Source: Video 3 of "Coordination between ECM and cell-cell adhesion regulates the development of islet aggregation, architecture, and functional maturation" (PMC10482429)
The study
The authors delete the extracellular matrix receptor integrin β1 (Itgb1), the cell-cell adhesion protein α-catenin (Ctnna1), or both in mouse endocrine cells, and test how matrix signalling and cell-cell adhesion act in islet development.

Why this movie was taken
It is the Itgb1-deleted half of a pair; Video 2 is the control. An E16.5 embryonic mouse pancreas explant (Ngn3-Cre; Itgb1 f/f; Rosa26 mT/mG) was cultured for 24 h, then filmed live by confocal microscopy. Green (membrane GFP) marks cells in which Ngn3-Cre has acted and their descendants, the endocrine lineage, here lacking Itgb1. Red (membrane Tomato) marks cells without Cre recombination. Single panel, 3D reconstruction in a bounding box. Per the methods, stacks of up to 80 µm (2.5 µm steps) were taken every 10 min; the printed clock runs from 0 to about 24 h. Scale bar 100 µm. Ducts and other structures are not labelled.

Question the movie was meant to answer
How do endocrine-lineage cells without Itgb1 move and arrange themselves over a day in culture, and where do they lie relative to the surrounding red tissue?

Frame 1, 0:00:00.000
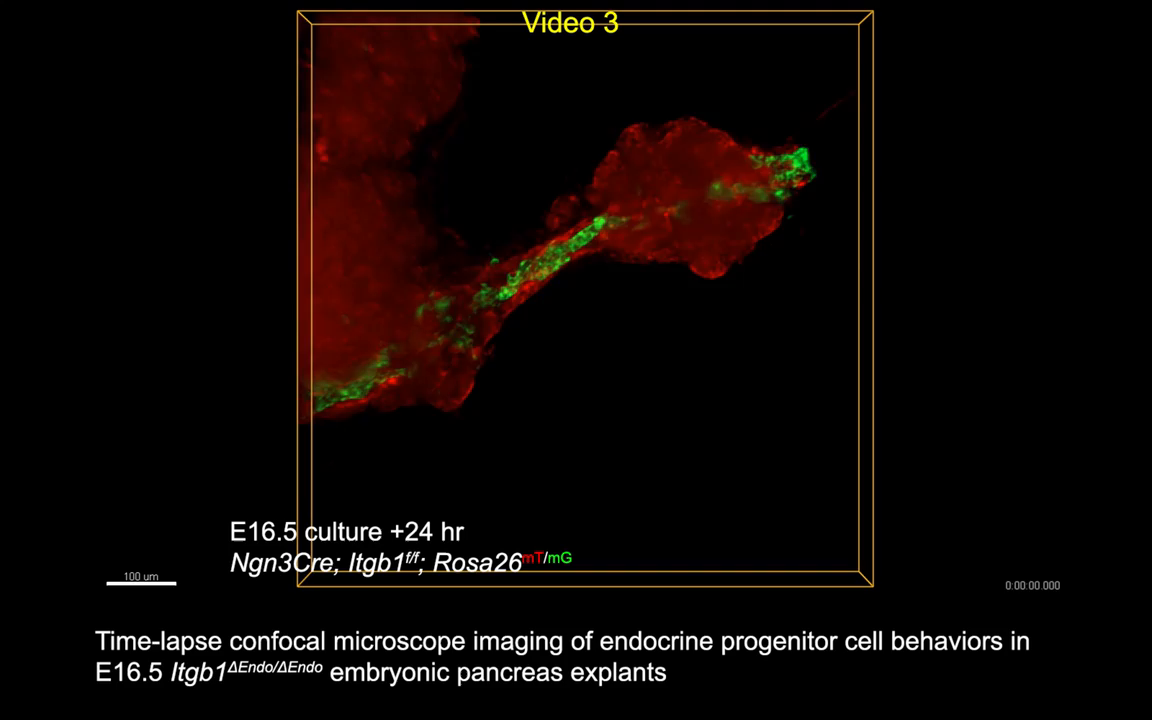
In the E16.5 mouse pancreas, a branched epithelium of ducts and acini sits in mesenchyme and is still producing endocrine cells. From other work, progenitors in the ductal cords switch on Ngn3, leave the duct lining and gather beside the ducts into cords and clusters that become islets. Integrin β1 lets such cells grip and sense laminins and collagens in the basement membrane, while cadherin–catenin junctions hold them to one another. This explant tests what the endocrine lineage does when the β1 class of matrix receptors is genetically removed but α-catenin is left intact.

The lineage is already abundant and grouped after a day in culture, so deleting Itgb1 has not prevented these cells from forming or associating. Membrane GFP outlines a nearly continuous cord of closely packed cells along the narrow bridge between the main tissue and a lobe, flanked by Tomato-positive cells. Looser groups lie at the base of the bridge, another strand follows the margin of the main tissue, and a cluster occupies the far tip of the lobe, apparently at its surface. The cord probably follows a duct, but no duct marker confirms this. One time point cannot show whether cells are migrating, and GFP reports Cre history, not integrin loss directly.

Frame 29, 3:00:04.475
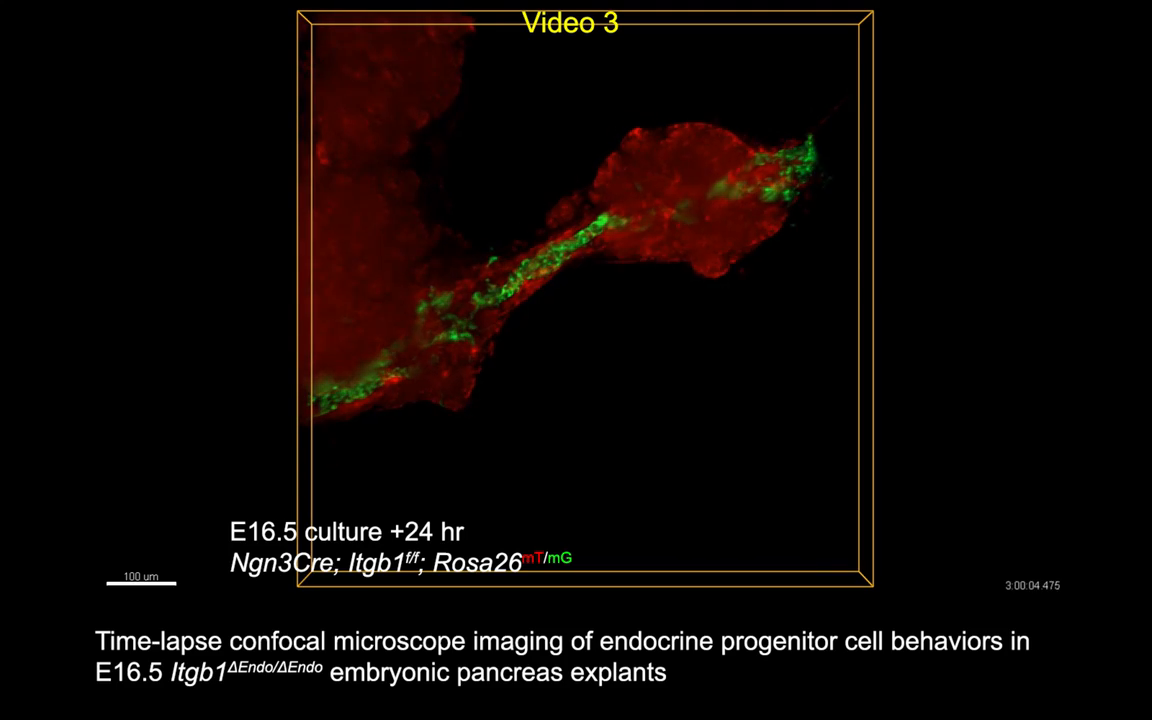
Over these three hours the Itgb1-deleted cells rearrange locally while keeping their collective layout. Along the bridge, the cord stays closely packed and in place between Tomato-positive cells, with no obvious stream of cells leaving it. Cohesion therefore does not require integrin β1 over this period; intact cadherin–catenin junctions probably hold the cells together, though junctions are not labelled here.

The groups at the base of the bridge are less static. Their membrane GFP becomes stronger and the patches form a more connected, irregular network, suggesting that cells shift and make contacts with neighbours. GFP building up in recently recombined cells, or cells moving in depth, could contribute to this too.

At the lobe tip, the compact cluster becomes looser and more ragged but remains at the tissue edge. The lobe also changes outline slightly, so some of this displacement may be passive tissue deformation rather than migration.

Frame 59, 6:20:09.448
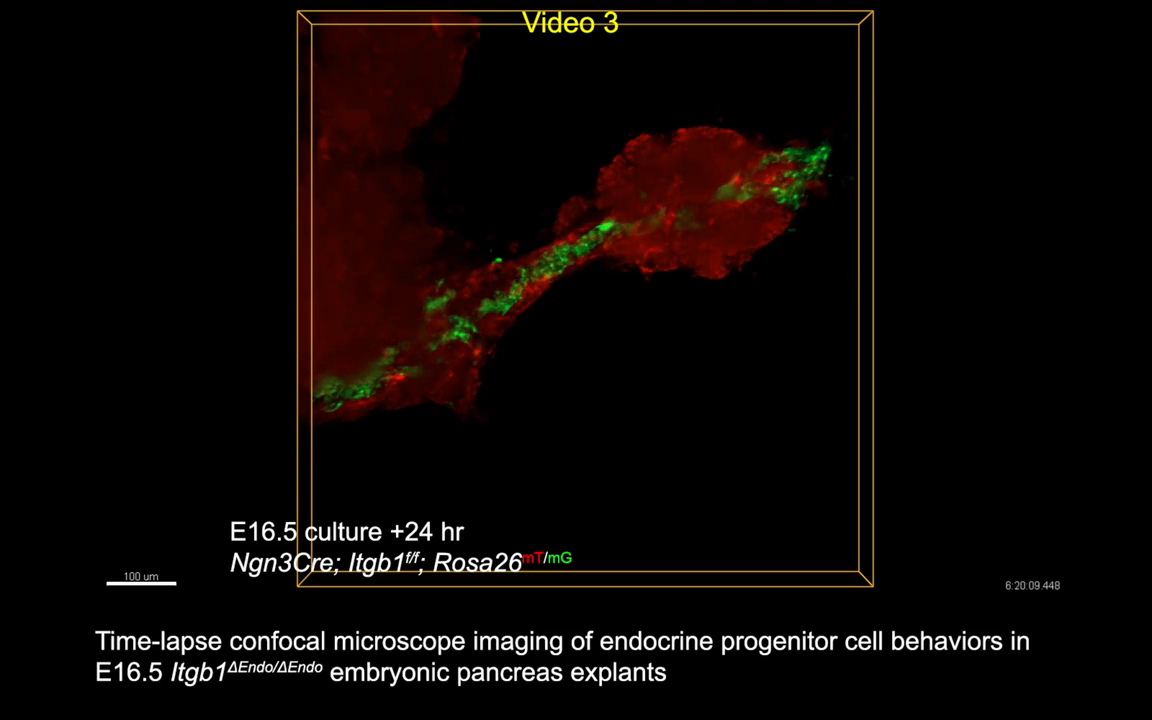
Over these three hours the Itgb1-deleted cells at the base of the bridge draw together into tighter groups. The open, irregular network seen earlier resolves into a small upper patch and a denser lower clump, with few GFP-positive links left between them. This fits cells pulling on one another through intact cadherin–catenin junctions, but loose groups at the bridge's base also draw together in the control explant over a similar time, so it need not depend on integrin loss. Junctions and matrix are not labelled, and cells leaving the imaged depth could also thin the links.

Along the bridge, the cord keeps its course between Tomato-positive cells but is no longer even: a shallow waist forms in the half nearer the base, so neighbours there are probably shifting. Its end at the lobe stays bright and compact. No stream of cells leaves it.

The tip cluster reaches about 15 µm farther outward while staying attached to the lobe. Because the whole explant shifts in much the same direction, only part of that displacement could be cell movement.

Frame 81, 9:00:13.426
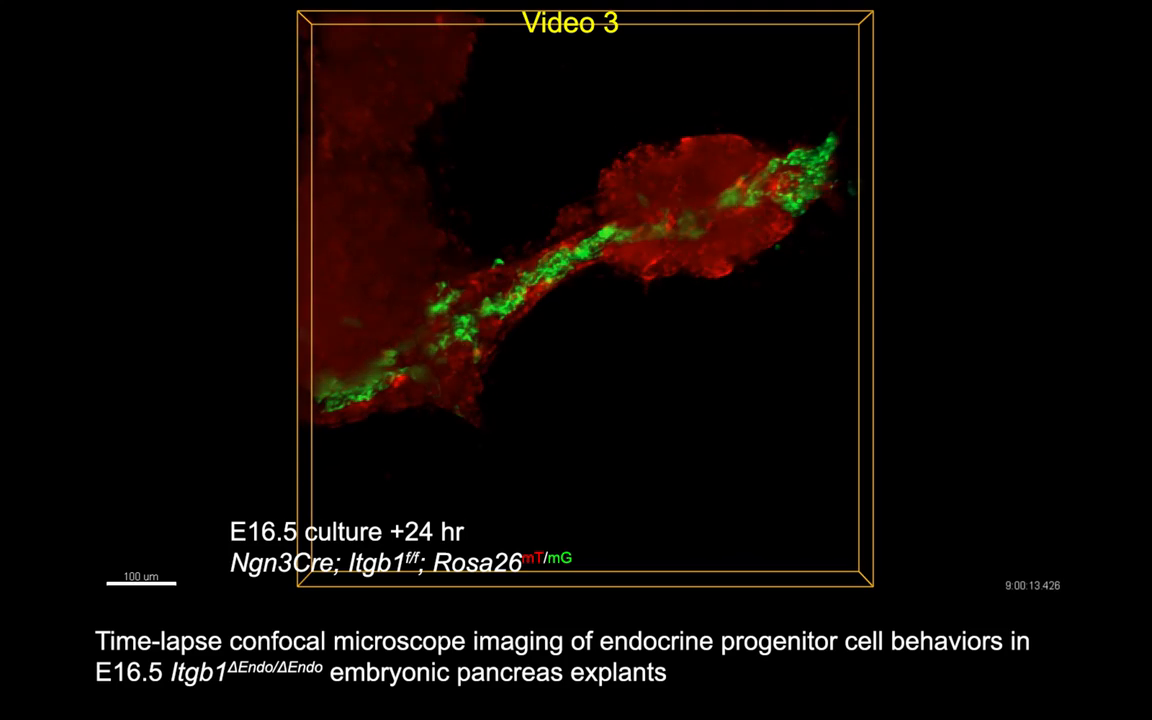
The Itgb1-deleted cells mostly hold their groups, while the bridge cord narrows at one place. The waist in the half of the cord nearer the base persists, with fuller, densely packed cells on either side. GFP looks much stronger everywhere, but Tomato brightens at the same moments, about 7 h and 9 h, so this is a change in imaging brightness and does not show tighter packing or rising GFP expression. The cord stays flanked by Tomato-positive cells, with no stream leaving it.

At the lobe tip, the cluster still surrounds a small Tomato-positive core and pushes a short point beyond the lobe, advancing by just under a cell diameter. The lobe flattens slightly over the same period, so tissue contraction may help push the cluster outward. Fainter GFP through the lobe, now easier to see, suggests that cord and cluster belong to one endocrine tract, perhaps following a duct.

At the base of the bridge, the two groups persist without merging, and the lower one nearly meets the cord. Tightening there has not clearly progressed, which weakens the idea of steady adhesion-driven aggregation.

Tomato-positive tissue begins a new outgrowth, a thin process roughly 20 µm long from the lobe's lower margin, probably mesenchymal.

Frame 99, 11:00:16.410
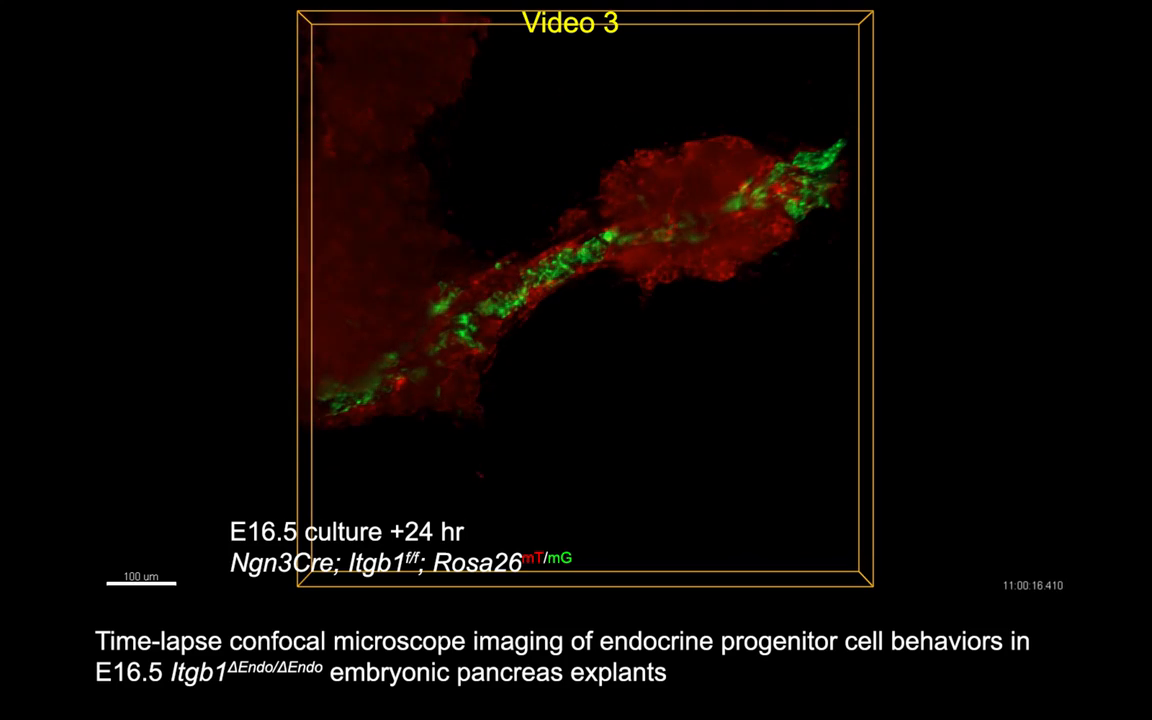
The Itgb1-deleted cells hold their collective layout over these two hours, but the bridge cord keeps thinning at its waist. Two fuller stretches of closely packed cells, still flanked by Tomato-positive cells, are joined by a narrower neck in the half nearer the base. GFP and Tomato both fall back in brightness, which explains the cord's generally patchier look, but the neck is a change of shape and so probably reflects neighbours moving apart or to either side.

The clearest cell displacement is at the lobe tip, where the cluster's point advances outward by roughly a cell diameter and the cluster opens into an upper projection and a lower group around the Tomato-positive core. The lobe's outline changes little, which makes cell rearrangement more plausible, though local tissue pushing remains possible.

Below the bridge's base, a pointed corner of Tomato-positive tissue blunts after about 10 h, perhaps as an attachment releases. The nearby GFP-positive groups barely move and still do not merge. One slender GFP-positive profile now stands alone in that corner tissue; it may be a cell that has left the groups, one that rose into view or one newly switched on by Cre.

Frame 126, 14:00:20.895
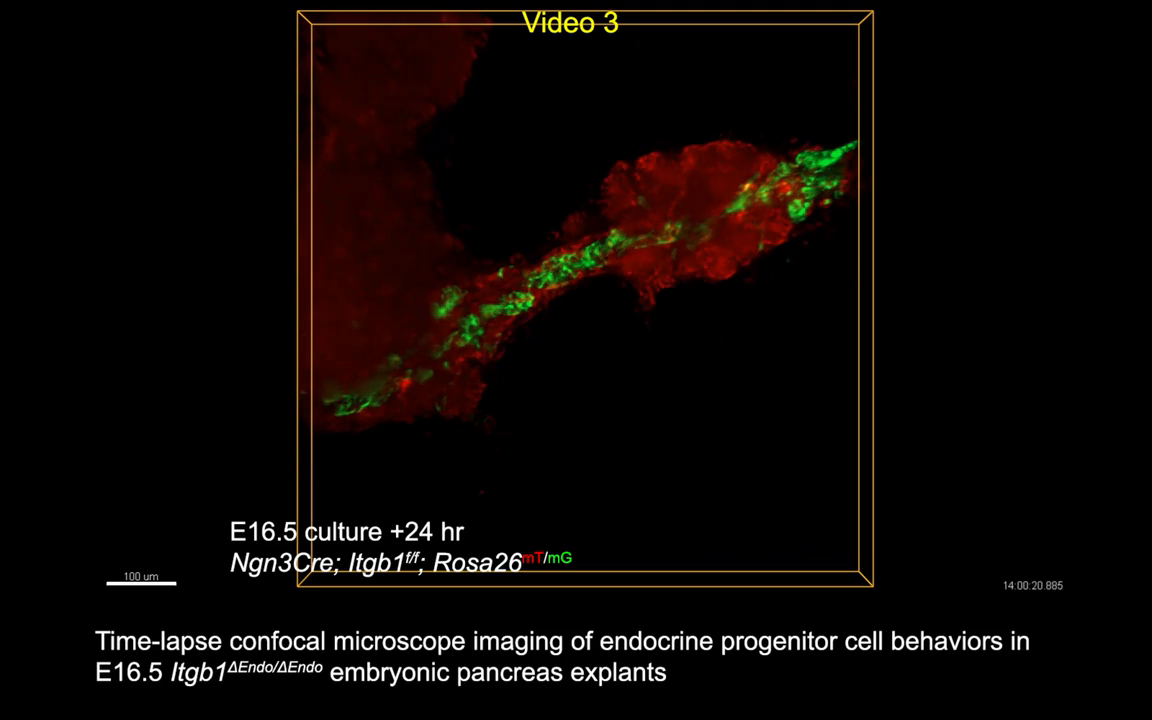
The Itgb1-deleted cells now pinch their bridge cord almost in two. The neck in the half nearer the base thins to a fine GFP-positive thread between a long upper segment and a shorter, rounder clump. The upper patch at the base also rounds up. The bridge does not lengthen (the span from base clump to the cord's lobe end goes from about 270 µm at the start to about 255 µm), so simple stretching is unlikely. Cells that pull on neighbours through catenin-based junctions but grip matrix poorly could bead up this way. However, division of endocrine cords into islets has also been proposed in normal neonatal pancreas (PMC2770846), so integrin loss may not be the cause.

At the lobe tip, the upper projection lengthens by one to two cell diameters and meets the edge of the imaged volume by about 13 h 20 min, hiding any further advance. The lower group becomes a compact, rounded cluster. Part of this outward movement is shared with adjacent Tomato-positive tissue.

Within the lobe, paired GFP-positive lines continue the cord, perhaps cells bordering a duct. A few slender GFP-positive profiles lie apart from the groups, in the corner tissue below the bridge's base and near the lobe's lower margin, so not every labelled cell is in a cluster.

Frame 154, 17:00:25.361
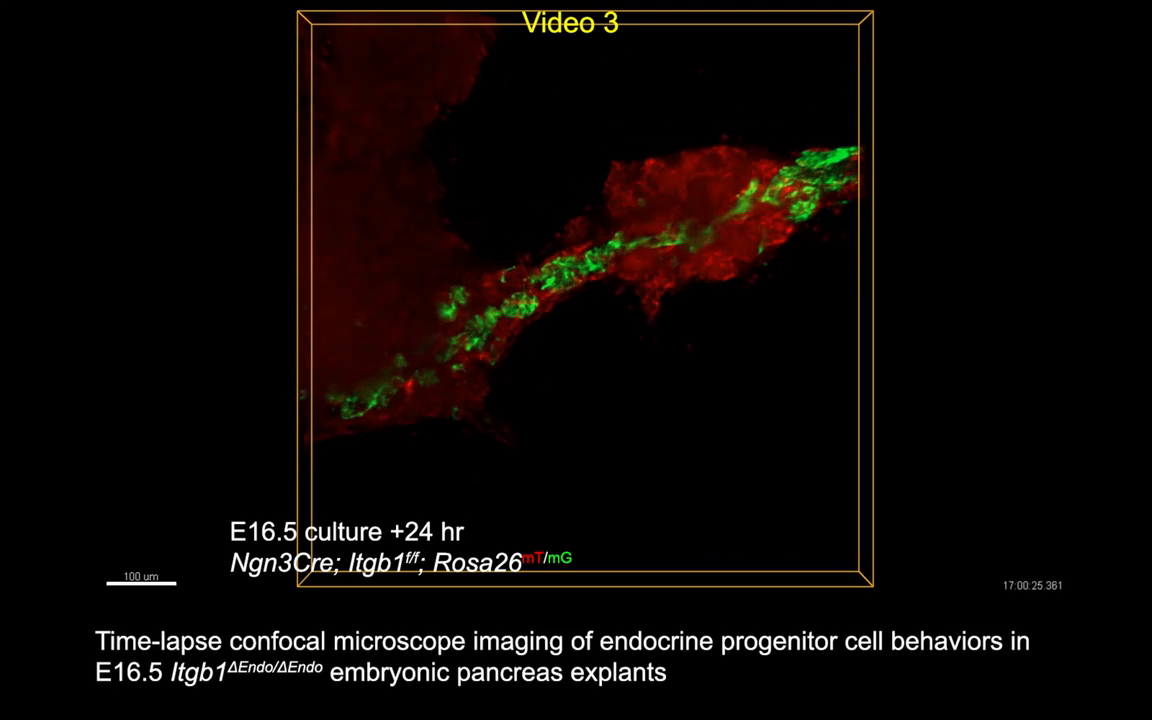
The Itgb1-deleted cells complete the break in the bridge cord and keep compacting within separate groups. The thread across the neck thins to faint remnants and a gap opens; the clump below it shortens and rounds up, while the long upper segment stays intact. Below it, the clump at the bridge's base becomes fuller and reaches close to the rounded one. The cord is therefore settling into a chain of clusters rather than fragmenting into single cells, although a few separate GFP-positive profiles persist in the tissue below the base. Cell–cell adhesion and cortical tension could drive this rounding, though neither is measured here. Depleting β1 integrin did not raise cortical tension in a β-cell line (PMC5187430), and base groups in the control explant also compact by this age, so the rounding need not follow from integrin loss.

At the lobe tip, the upper projection and lower group remain in one mass, and GFP-positive cells fill more of the space between them. The volume's edge still cuts off the outermost cells. Behind the tip, a patch of overlapping Tomato and GFP becomes mostly GFP-positive, perhaps because recently recombined cells are losing residual Tomato, or because neighbours shift in depth.

Tomato-positive tissue also remodels: the lobe's scalloped upper margin flattens, its lower outgrowth reaches about 60 µm, and the main tissue's lower corner extends outward.

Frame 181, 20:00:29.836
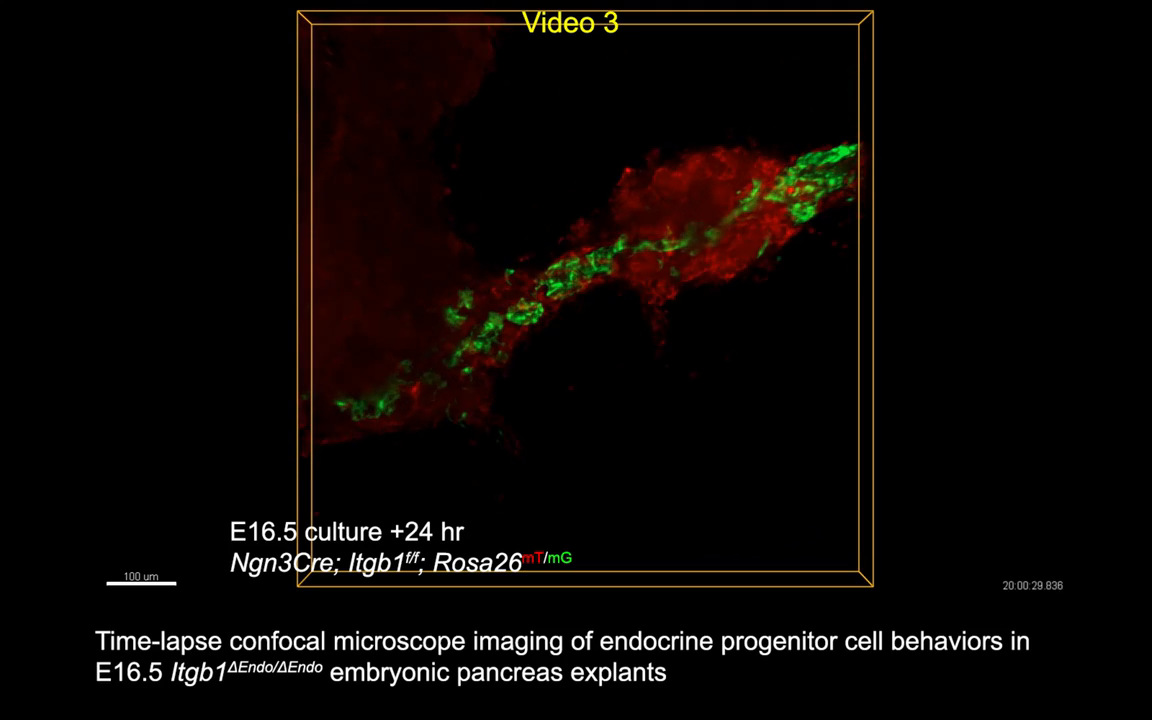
The Itgb1-deleted cells keep the chain of clusters they have formed. The rounded clump below the gap becomes a smoother, sharply bounded oval by about 18 h 20 min and then holds that shape, as expected if cell–cell adhesion and cortical tension minimise a cluster's free surface. It does not rejoin the upper cord segment, although thin GFP-positive processes reach into the gap, nor does it fuse with the clump at the bridge's base.

Compaction is not uniform. The base clump becomes patchier, the upper patch beside it splits into two lobes, and the upper cord segment shows more gaps between GFP-positive membranes. Cell shifting or changing depth could explain these. In the corner tissue below the base, several small GFP-positive profiles now lie apart from any cluster. The tip cluster remains one mass.

The strand along the main tissue's margin is now a shorter, rounder clump with a thicker layer of Tomato-positive tissue between it and the free edge, mainly because that tissue spreads outward.

Tomato-positive tissue is more dynamic: the spike beneath the lobe lengthens to about 80 µm as a thin, frayed strand, while the lobe's upper corner near the bridge pulls inward and rounds. These are probably mesenchymal cells, which still have integrin β1 and can pull on matrix; the endocrine clusters send out no strand of comparable length.

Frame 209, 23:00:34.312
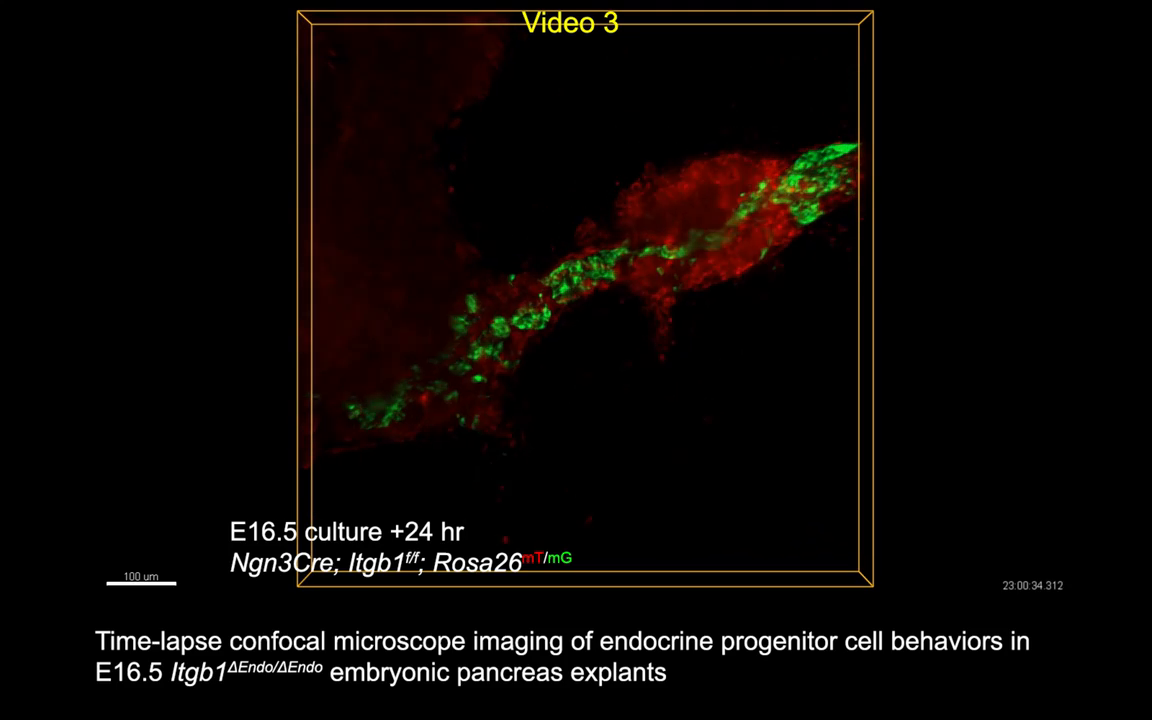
The Itgb1-deleted cells at the bridge's base now divide their elongated clump into smaller compact groups, as the cord did earlier. From about 21 h the clump loosens along its length, and by about 22 h a small rounded group stands out beside the older oval, with a patchier group below it joined by only thin GFP-positive links. GFP stays strong in these pieces, so the patchiness noted at 20 h was probably the start of this split. Cells that hold one another through catenin-based junctions but grip matrix poorly could bead up this way, though neither adhesion nor tension is measured.

Farther below, the lineage is more dispersed: about five small GFP-positive profiles, each one or a few cells, now lie separately among Tomato-positive cells in the corner tissue. They may have left the groups, risen into view or recently undergone recombination; without tracks these cannot be told apart.

The oval and the upper cord segment remain separate. At the lobe tip, GFP-positive cells fill in between the projection and the lower group, making a denser mass.

Over 23 h, most of the lineage has regrouped into clusters, with a minority of cells apart near the base. It stays between Tomato-positive cells along the bridge but reaches the tissue edge at the tip.

